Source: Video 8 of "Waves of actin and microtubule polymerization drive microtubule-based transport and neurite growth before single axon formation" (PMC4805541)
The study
The authors film primary hippocampal neurons from E18 rat embryos in culture, at the multi-polar stage before one neurite becomes the axon. They study actin waves (growth-cone-like, F-actin-rich structures already described in neurites by earlier work) and ask whether and how these relate to microtubules, microtubule-based transport and neurite outgrowth.

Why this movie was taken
To follow F-actin and a vesicle marker together in the same neurite over time; cropped images from it were used to make a kymograph. No drug treatment is stated. Two panels show the same field side by side: left, F-tractin-mCherry, a marker of F-actin; right, Citrine-Synaptophysin (labelled Citrine-Syph), a pre-synaptic vesicle marker used to image vesicle movement. Both are in inverted greyscale, so darker means more signal. One frame per minute, clock printed from 0 to 41 min, 42 frames, played at 5 frames per second. Scale bar 10 µm.

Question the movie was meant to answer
How are F-actin and synaptophysin-positive vesicles distributed along the neurite over time, is there any relation between the two, and how long do any changes last?

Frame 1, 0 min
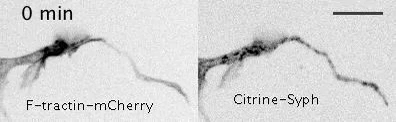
A multipolar hippocampal neuron, not yet committed to one axon, is carrying an actin wave along one of its neurites. The neurite is built on a microtubule core, along which motors carry membrane vesicles out from the cell body and back. F-actin normally concentrates in the growth cone at the tip, but earlier work showed that growth-cone-like actin patches also form near the base and travel outward. F-tractin reports that F-actin, and synaptophysin reports vesicles whose delivery depends on microtubule transport, so the pair can test whether a passing wave changes where cargo goes.

At this moment the wave sits in the proximal part of the neurite, just beyond the cell body. There F-actin is dense and the shaft is broadened. A thin veil rises on one side, and on the other a split process about 6 µm long trails back toward the cell body, as in a growth cone that has protruded and is now being left behind. Ahead of the wave the shaft is slender and F-actin-poor, and the tip, roughly 30 µm away, has no large growth cone. Synaptophysin puncta cluster in the wave region but also line the shaft to the tip, so vesicles already reach the end. The wider shaft there could hold more vesicles simply by volume; one frame cannot show whether the wave recruits them.

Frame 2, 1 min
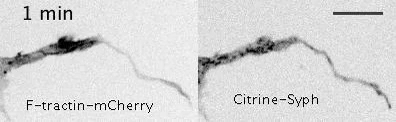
The wave is remodelling quickly and its actin is shifting outward, as expected if filaments assemble on the tipward side and disassemble behind. The densest F-actin now lies about 2 µm farther along the neurite, the part nearer the cell body has thinned to a pale interior with denser edges, and F-actin fills the widened shaft up to where it abruptly narrows. One interval is too short to give a speed.

The trailing protrusions on the lower side have gone and the upper veil has shrunk to a compact ruffle. Withdrawal within a minute suits Arp2/3-type dynamic actin, though lifting off the substrate could look similar.

Synaptophysin puncta are spread through the broadened shaft, some within the dense actin and many behind it, so the vesicles do not simply match F-actin. The thin shaft and tip still carry signal, without clear growth. At one frame per minute, individual vesicles cannot be tracked, so recruitment remains untested.

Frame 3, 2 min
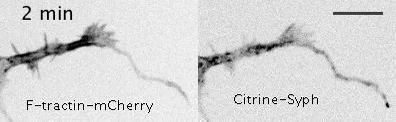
The actin wave has advanced and opened into a growth-cone-like fan. The densest F-actin has moved roughly 4 to 5 µm tipward, and ribbed veils now spread over the start of the previously slender shaft. The ribs suggest bundled filaments within a branched, Arp2/3-type network pushing the membrane outward.

Nearer the cell body, the neurite has also put out several new thin, filopodium-like protrusions, and F-actin there is denser again. The wake is therefore not simply disassembling, as I suggested at 1 min; this could be local actin reassembly or the start of another wave.

Synaptophysin puncta stay mostly in the shaft, many behind the fan, as expected if vesicles remain on microtubules. The faint, diffuse signal within the fan could be synaptophysin in the plasma membrane or bleed-through from F-tractin. A compact synaptophysin spot has sharpened at the tip without clear outgrowth. The wave is still far away, so it cannot have delivered that cargo by arriving there.

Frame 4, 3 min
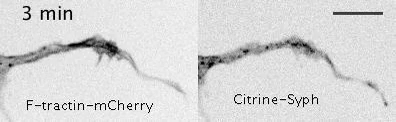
The actin wave keeps advancing by taking its fan apart and rebuilding it further along. The ribbed upper veil has collapsed to a low, faint ruffle, while a dense F-actin patch has formed roughly 5 µm tipward, with a tapered protrusion and shorter ones now on the opposite side of the shaft. Turnover this fast suggests new assembly at the front with disassembly or retraction behind, rather than one intact structure sliding along.

Nearer the cell body, the thin protrusions have withdrawn and F-actin has faded, so the actin there at 2 min was transient, and a second wave now looks less likely.

Synaptophysin puncta now lie within the advanced wave region, where before there was mostly diffuse signal. Vesicles may be entering newly widened shaft, but bleed-through or simply greater volume could contribute. The tip spot has weakened and a small one appears several micrometres behind it, perhaps cargo moving back or newly arriving cargo. The tip itself has not grown and may have drawn back slightly.

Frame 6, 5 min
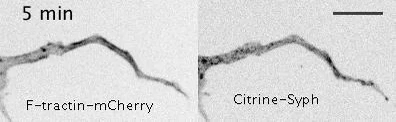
The actin wave has run quickly outward and then spread along the shaft. Its dense front advanced about 5 µm in the first minute, with only short protrusions left, then lost its sharp edge as F-actin became streaked along a smooth, thicker shaft. Formerly pale distal neurite now contains more F-actin almost to the tip. Probably the fan's branched network disassembled while filaments assembled or redistributed ahead.

The shaft stays broad where the wave has passed, which would give more room for microtubules and cargo. Synaptophysin signal has fallen around the old fan and strengthened at the leading part of the wave and in the thin shaft beyond. This fits vesicles moving outward with the wave, but added volume or unrelated transport could do the same. The tip has not grown; it lies about 1 µm behind its place at 2 min. In other hippocampal neurons the tip also pulls back while a wave travels toward it, before any growth (PMC5372798).

Near the cell body, a new F-actin patch has shifted several micrometres outward and now ruffles a widened, puncta-rich shaft, so I dismissed a second wave too early at 3 min.

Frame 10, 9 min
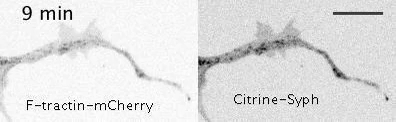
The neuron is launching its second actin wave along the path of the first. Around 6 min the proximal patch faded, then rebuilt with a thin filopodium and a small ruffle. By 8 min dense F-actin lined both edges of the widened shaft and packed its leading ruffle, while the first wave's F-actin had thinned in the distal shaft. A minute later broad veils fan out near the bend. The leading ruffle thus moved roughly 6 µm in three minutes, mostly after 7 min, probably by burst-like Arp2/3 assembly.

The 9 min F-tractin panel copies the synaptophysin pattern, even its background speck, so F-actin cannot be judged there.

Synaptophysin puncta now crowd the shaft beneath the veils, fitting vesicles entering widened shaft. At 8 min the dense actin edges had no equal counterpart in synaptophysin, so bleed-through now looks less likely for the diffuse veil signal.

Ahead of the wave, the distal vesicles are moving the other way. A compact cluster that lay a few micrometres beyond the distal kink at 7 to 8 min has shifted about 2 µm toward the cell body and now sits at the kink. A separate dense spot marks the tip, as one briefly did at 6 min, while the tip has not clearly grown.

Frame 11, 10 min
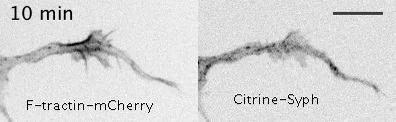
The second actin wave is moving outward by folding up its rear and building a new front. The trailing upper veil is gone, and a dense F-actin band now runs along that edge into the fan. It is probably the collapsed veil's filaments bundled along the edge, perhaps under myosin tension. Ahead, ribbed veils and filopodia splay from both sides, with the lower veil about 3 to 4 µm farther out. As the 9 min F-tractin panel was a synaptophysin copy, I compare veil positions, not F-actin levels.

The dense edge is almost absent from synaptophysin, further evidence against strong bleed-through. Puncta beneath the fan are less crowded than a minute ago, so the vesicle cluster there was brief or has dispersed. The shaft just ahead has widened and carries signal, fitting vesicles entering it.

The compact vesicle cluster at the kink keeps moving back: it lies nearly 2 µm closer to the cell body, on the near side of the kink, so it and the wave are approaching each other. At the tip the dense synaptophysin spot has gone, and the thicker end stops 1 to 2 µm short of its old place with a faint thread ahead. The neurite may be shortening slightly, or the last stretch has only thinned, while the wave is still well short of it.

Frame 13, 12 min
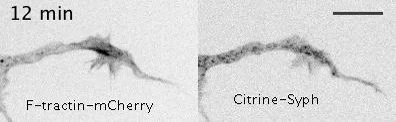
The second actin wave keeps moving outward, with its strongest F-actin switching sides. The thick band along the upper edge has weakened. In its place, a dense band formed on the opposite edge at 11 min and moved roughly 2 µm tipward by 12 min. The upper protrusions have sunk to a low ruffle, while short filopodia and ribbed veils fan from the other side. The edges probably alternate between Arp2/3-driven protrusion and collapse, while F-actin fades from the still-wide shaft behind.

Synaptophysin puncta clustered near the dense actin at 11 min and now crowd the wave's leading part and the shaft ahead. The vesicle cluster from the kink moved back about 2.5 µm more by 11 min and has now met this leading part, leaving one small spot at the kink. Its net drift was about 2 µm per minute over three minutes. That is far slower than fast axonal transport but faster than the 0.5 µm per minute backward flow of the microtubule array reported in such neurites (PMC9635824), so many short, biased motor runs are a possible cause. The wave may therefore gather vesicles from ahead as well as from behind, although the wider shaft also adds volume.

The thread at the tip carries synaptophysin again and ends within about 1 µm of its 9 min position, so any shortening so far is small; the wave has still not arrived.

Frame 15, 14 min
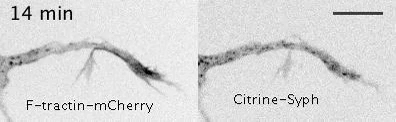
The second actin wave has raced down the last slender stretch of neurite and is close to the tip. Its densest F-actin moved roughly 6 µm tipward by 13 min and about 4 µm more by 14 min, thickening the shaft past the old kink and leaving only a short thin terminal process. By 14 min forward-pointing filopodia splay from it, so the wave is starting to resemble a growth cone. The tip has not lengthened; it has drawn back by 1 to 2 µm, mostly in the last minute. In other hippocampal neurons, too, the tip retracts toward an oncoming wave before merging with it, and this pull is lost when myosin II is inhibited (PMC5741660).

Behind it, the lower veils condensed into one backward-pointing side process. Its base then shifted several micrometres toward the cell body, joined to the wave by a thin F-actin bundle along the shaft edge. Probably its stalk zipped onto the shaft while its far end stayed adhered.

Synaptophysin puncta now fill the thickened distal shaft, with a dense group just beyond the peak F-actin. Vesicles therefore reach this segment as the wave does, although added volume still contributes.

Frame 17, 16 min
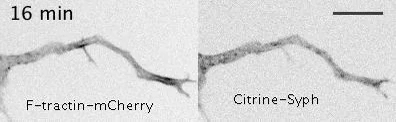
The second actin wave has reached the neurite tip and become its growth cone, and the end of the neurite is now advancing. F-actin moved about 2.5 µm tipward by 15 min, absorbing most of the thin terminal process, then only 1 to 1.5 µm more as it resolved into parallel bundles feeding a fork of two pointed processes. The leading branch reaches about 3 µm past the tip as it stood at 14 to 15 min, mostly after 15 min. Most of this makes up for the length lost while the wave approached, since the neurite is now about as long as at 9 min. The wave's actin probably now drives protrusion there, though so far the gain is mainly fine branches.

Behind it, the shaft has become more angular, perhaps because the advancing tip pulls it taut between adhesions. The side process shrank by about a third as its base shifted toward the cell body, so its far end did not stay anchored, as I suggested at 14 min.

Synaptophysin signal extends with the thickened shaft to the fork's base, while the dense group seen at 14 min has spread and weakened. Vesicles therefore reach the new growth cone, so far without a strong peak there.

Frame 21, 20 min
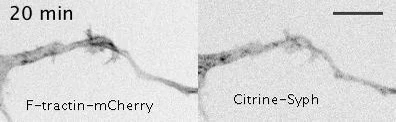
The neurite has extended past the field edge while a third actin wave erupts behind it. By 17 min the leading branch had thickened and reached the edge, and the other branch then retracted, so the gain is no longer just fine branches, though the tip is now out of view. Behind it, the shaft thinned and lost F-actin; its widening faded within minutes of the wave passing.

A very dense synaptophysin cluster, about 2 µm long, filled the end of the visible branch at 17 min, was still strong at the edge at 18 min and had gone from view by 19 min. F-actin there did not peak in the same way, so this is not bleed-through. Vesicles thus packed into the growing end once the wave had become its growth cone, then moved on or dispersed.

Near the bend, the shaft straightened by 18 min, leaving a thin strand along its old path. This supports my guess of tension, probably with a residual adhesion. F-actin left mid-shaft, beside the shrinking side process, may have seeded the third wave. By 19 min veils and filopodia had burst from both sides, and a minute later the dense F-actin lay roughly 5 µm tipward, with most upper veils collapsed.

Synaptophysin is weaker in the narrowed distal shaft and mostly diffuse in the wave, while puncta remain concentrated near the cell body. This wave has so far gathered few vesicles.

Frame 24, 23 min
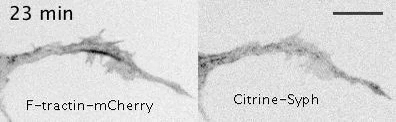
The third actin wave has stopped moving as a compact patch and is spreading along the bend, while the neurite ahead gives back some of its new length. By 21 min broad, faint veils fanned from both sides and forward filopodia reached past the old dense patch. The tall upper veil then collapsed, and a lower one advanced in its place, leaving the front about 4 µm tipward. Meanwhile F-actin concentrated into a long cable along the bend's concave edge. It is probably bundled actin under myosin tension, which would suit the shaft straightening ahead.

The tip came back into view by 22 min and withdrew about 1 µm more by 23 min, so calling the outgrowth consolidated at 20 min was premature.

Synaptophysin shows no equal cable and only diffuse signal in the veils. Puncta now concentrate in the swollen terminal segment, well ahead of the wave. They may be newly delivered, or compacted as the tip shortens; the third wave's arrival cannot explain them.

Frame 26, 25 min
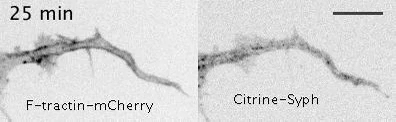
The neuron is launching a fourth actin wave near the cell body while the third disperses along the distal shaft. At 24 min a short F-actin band and scattered spots marked the proximal shaft; within a minute dense F-actin lined both edges there and veils burst out. This abrupt onset, about 10 to 12 µm behind the old cable, suggests new local assembly, probably Arp2/3-driven, rather than the third wave moving back.

The third wave's broad lower veil collapsed first, as F-actin moved into the outer bend and the cable weakened. By 25 min its F-actin had spread along smooth, thicker shaft, leaving a thin spike and a small pointed veil, probably held by residual adhesions. The shaft has become kinked, so the tension I inferred at 23 min may have relaxed. The tip withdrew slightly by 24 min, then held. It now lies about where it was at 6 to 9 min, so the length seen to be gained after the second wave has been given back.

Synaptophysin puncta compacted near the tip at 24 min, then spread back along the terminal shaft, so that accumulation was brief. Vesicles lie beneath the new wave, but the proximal shaft was already rich in puncta.

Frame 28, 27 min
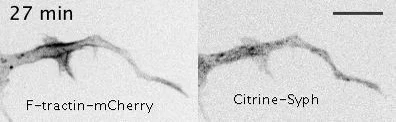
The fourth actin wave is moving out by clearing actin behind it and fanning tipward. The dense F-actin advanced about 2.5 to 4 µm by 26 min, then largely stalled as its rear cleared from both edges of the proximal shaft. A tall upper veil rose and sank to a ruffle, leaving a thick band along that edge. Opposite it, short spikes gave way to one tapered process about 4 µm long, probably veil filaments bundling around an adhesion.

Synaptophysin puncta clustered beneath the wave at 26 min and persist at 27, while signal near the cell body fell. The shaft behind is nearly as wide but less puncta-rich, so width explains vesicle enrichment less well than I suggested at 20 min; local thickness could still contribute.

The third wave's F-actin has faded from the middle of the distal shaft, which is thinning, and is now relatively concentrated in the terminal segment. Some of it may have reached the end, but the tip has not clearly grown.

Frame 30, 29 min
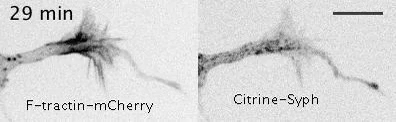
The fourth actin wave has restarted and opened into its broadest growth-cone-like fan. By 28 min dense F-actin had broken into streaks across the shaft while the fan's front jumped about 5 to 6 µm tipward. A minute later the dense zone caught up, ending 3 to 4 µm beyond its 27 min place. It now lines both edges around a paler core, probably occupied by microtubules. The upper ruffles gave way to a tall veil, and new filopodia splay below and forward. Assembly therefore probably leads, with dense bundles consolidating behind it.

Synaptophysin puncta remained clustered near the old dense zone at 28 min, then spread along several micrometres of shaft beneath the fan. Vesicles seem to follow the front with a lag, though shaft widening could contribute.

Ahead, the distal shaft has thinned and terminal F-actin has faded. The main tip has withdrawn about 1 µm, leaving a faint thread, so the third wave's remnants did not produce growth. The dense synaptophysin spot there again accompanies shortening, which favours compaction, although delivery remains possible.

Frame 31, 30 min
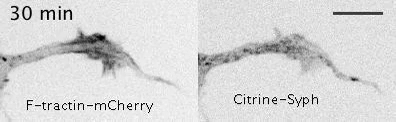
The fourth actin wave is advancing by collapsing its broad fan and rebuilding dense actin at the front, the same cycle as before. The F-actin peak on the upper edge has moved about 4 µm tipward. The tall upper veil has sunk to a low ruffle with one small spike left behind, the forward filopodium has gone, and the long lower filopodia have given way to a shorter fan. The edge bands behind have weakened, probably through disassembly, while the start of the slender shaft has thickened and gained F-actin.

Synaptophysin puncta are spread more evenly beneath the wave and reach into this widening shaft, so vesicles enter it as the wave does, with no sharp peak matching the dense actin.

At the neurite end, the compact synaptophysin spot now lies about 4 µm nearer the cell body, leaving a thinner terminal process. This repeats what happened at 8 to 12 min, when a distal cluster moved back as the second wave came out to meet it. Either vesicles are moving back, or the swollen end is withdrawing from an adherent thread. Simple compaction at the tip, which I favoured at 29 min, explains this less well.

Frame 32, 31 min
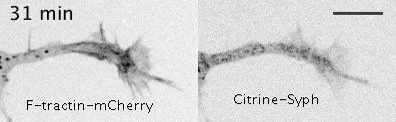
The fourth actin wave has jumped about 6 to 7 µm along the neurite in a minute and rebuilt itself as a compact, growth-cone-like fan over the formerly slender shaft. F-actin now forms a dense zone across the shaft there, with a broad veil in front and filopodia splaying on both sides. The old upper-edge patch has dispersed, leaving a trailing spike with a faint veil, while thinner bands still line both edges. This again suggests fast assembly ahead with slower clearance and bundling behind.

Synaptophysin puncta extend along the thickened shaft to the fan's base, but the veils hold only diffuse signal. Vesicles thus enter the new segment with the wave, without peaking at its densest actin. The compact spot near the tip has vanished while the terminal process remains, so its cargo has probably moved back or dispersed. The neurite end has drawn back 2 to 3 µm in all since 27 min as the wave came closer, much as before the second wave arrived, which fits the pull on the tip known from other cultures.

Near the cell body, scattered F-actin spots and a thin filopodium have appeared. Similar spots preceded the fourth wave at 24 min, so a fifth may be starting, though they could be transient.

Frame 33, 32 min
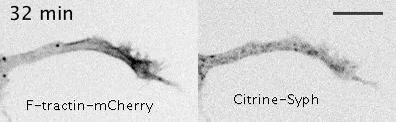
The fourth actin wave has folded its fan and packed its F-actin into the neurite's last few micrometres of thickened shaft. The dense zone has moved roughly 2 to 4 µm tipward, while the broad front veil has shrunk to short ruffles on the upper side. The lower filopodia and the trailing spike have gone, leaving a smooth concave edge lined with F-actin. Some filaments probably bundled along the edges while others disassembled.

Synaptophysin puncta have extended a similar distance and now form a small cluster overlapping the leading part of the dense actin. Vesicles therefore peak closer to the F-actin than at 31 min, although the shaft there has also just widened. Only a thin terminal process remains ahead, its end not advanced and perhaps slightly withdrawn, so outgrowth has not resumed.

Near the cell body, the filopodium and most F-actin spots have disappeared and no edge bands have formed, so the fifth wave I suggested has not developed yet.

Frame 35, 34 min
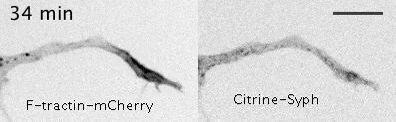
The fourth actin wave has reached the neurite end and is converting the thin terminal process into a thicker, F-actin-filled one. Its densest F-actin moved about 4 µm tipward by 33 min, as the upper ruffles collapsed and a long, thin filopodium appeared. By 34 min it had spread into lengthwise streaks reaching the tip, with a dense band along the upper edge and a few filopodia below. Probably the fan's branched network was replaced by bundles. The tip has gained about 1 µm at most, so thickening precedes clear outgrowth.

Behind it, F-actin has cleared from the bend, where the shaft is narrowing.

Synaptophysin signal shifted about 3 µm with the wave by 33 min, then held as a cluster in its leading part, without matching the dense edge band. The bend has lost puncta, suggesting vesicles moved on with the wave, though narrowing contributes.

Near the cell body, one compact F-tractin spot probably moved back several micrometres. Such spots may be mobile organelles carrying the marker, making them weaker forerunners of a wave than I suggested at 31 min.

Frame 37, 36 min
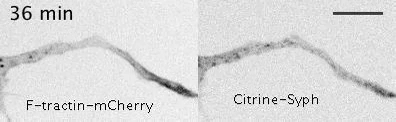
The fourth actin wave has become the neurite's growth cone, and the neurite is lengthening rapidly. During the first minute the thin terminal process filled with F-actin and widened into a blunt end with fine filopodia splaying forward, with little advance of the shaft itself. By 36 min the filopodia were gone and thick shaft had extended at least 4 µm, beyond the field, so the new tip is unseen. At least 2 to 3 µm of this regains length lost while the wave approached. This supports thickening before outgrowth; probably actin protrusion and adhesion come first and microtubule-filled shaft follows.

Synaptophysin puncta reached the blunt end by 35 min, slightly ahead of the densest F-actin, and now concentrate in the newly extended segment, overlapping it. Vesicles therefore accompany the wave into new growth, though local volume still contributes.

Behind, the distal shaft has straightened, narrowed and lost F-actin and vesicle signal, consistent with pull from the advancing end and clearance after the wave. Near the cell body, a weak F-actin edge band appeared at 35 min and faded, so no fifth wave has established itself.

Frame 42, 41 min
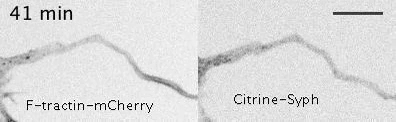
The neurite is settling after the fourth wave: its actin and cargo enrichments fade, but shaft still extends beyond the field, so the length gained in view has lasted five minutes. The densest F-actin at 36 min moved about 1 µm or less by 37, then thinned into lengthwise streaks, still strongest along the last visible stretch at 41. The distal shaft has narrowed by roughly a quarter and become wavy from 38 min, so the pull I inferred has probably relaxed. The unseen tip may still be growing or withdrawing.

Synaptophysin clustering there largely dispersed by 37 to 38 min, while F-actin remained enriched. Vesicles may have moved on past the field edge or back. Puncta persist near the cell body, so bleaching alone cannot explain the loss. Enrichment is therefore brief, lasting minutes, and can end before the actin does.

F-actin patches flare along the cell body margin and another process, but only faint streaks appear in this proximal shaft, so no fifth wave launches. Overall, synaptophysin signal in the shaft rises as F-actin arrives, usually within the same minute or the next, while compact puncta follow it more loosely; the movie shows correlation, not cause.

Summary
This multipolar neuron repeatedly sends growth-cone-like actin waves along one neurite, at about 2.5 to 3 µm per minute for the two that travelled its length. Each probably advances by assembling F-actin ahead while veils and filopodia behind collapse, bundle or disassemble. The shaft widens temporarily, which may make room for microtubules and cargo.

The first wave, already present at 0 min, spread along the distal shaft by 5 min while the tip drew back about 1 µm. The second built up near the cell body at 6–9 min, reached the tip by 15–16 min and became its growth cone. The neurite then grew past the field edge by 17 min. A third erupted mid-shaft at 18–20 min but dispersed by 25 min, when the tip was back where it had been at 6–9 min. The fourth started near the cell body at 24–25 min, fanned out at 29–30 min, reached the end at 33–34 min, and was followed by extension beyond the field by 36 min. The tip withdrew 2–3 µm as the second and fourth waves approached, so part of each extension only regained lost length. At 41 min the shaft still crossed the edge, narrower and without a fifth wave.

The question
Partly answered. Synaptophysin-positive vesicles occur along the whole neurite and stay plentiful near the cell body. At a given place, shaft synaptophysin rises with F-actin in the same minute or the next (correlation about 0.6, against 0.1 or less when one record is shifted in time). Compact puncta follow more weakly, best after 1–2 min. Vesicle signal tends to lag the fourth wave until 31 min and leads slightly at 34–36 min. The match is not one to one: dense edge actin at 8, 10 and 23 min had no equal synaptophysin signal, the third wave gathered few vesicles, and distal clusters at 9, 23 and 30 min lay ahead of the waves. A very dense cluster filled the growing end at 17–18 min, after the second wave arrived. Local enrichments last about one to a few minutes, while the second and fourth waves took roughly 8–10 min to travel. At 37–38 min the vesicle cluster dispersed before F-actin faded. Widening adds volume, diffuse veil signal adds to synaptophysin, one-minute sampling prevents vesicle tracking, and the 9 min F-tractin panel duplicates synaptophysin. Recruitment and cause therefore remain open.

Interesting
1. Clear extension followed the second and fourth waves, which reached the end as concentrated actin, but not the first and third, which spread out earlier. Wave integrity may decide outgrowth. Low confidence, with four waves and the tip sometimes out of view. Visible gain after the second wave was lost within about 8 min, and other work disagrees on whether waves give net growth (PMC5372798 finds a small gain, PMC5741660 none). Test: score arrival F-actin against lasting growth across many neurites, and disrupt waves midway with local Rac inhibition.

2. Waves advance in jumps, with protrusion and dense actin switching sides (10–12, 21–23 and 29–32 min). This could reflect alternating Arp2/3-driven protrusion and myosin-driven bundling. The behaviour is clear; the mechanism is a guess. Test: image every few seconds with Arp2/3 and myosin II markers, then acutely inhibit each.

3. Distal vesicle clusters moved toward the oncoming wave: one about 6 µm back at roughly 2 µm per minute (8–11 min), meeting the second wave by 12 min, and one about 4 µm back at 29–30 min ahead of the fourth. The tip withdrew in the same periods, as known elsewhere, where it depends on myosin II (PMC5741660). The waves may thus gather cargo from both sides. The first movement is clear, but whether motors or a contracting shaft carry the vesicles is open. Test: photoconvert distal vesicles, add volume and microtubule fiducial marks, and inhibit dynein or myosin II.

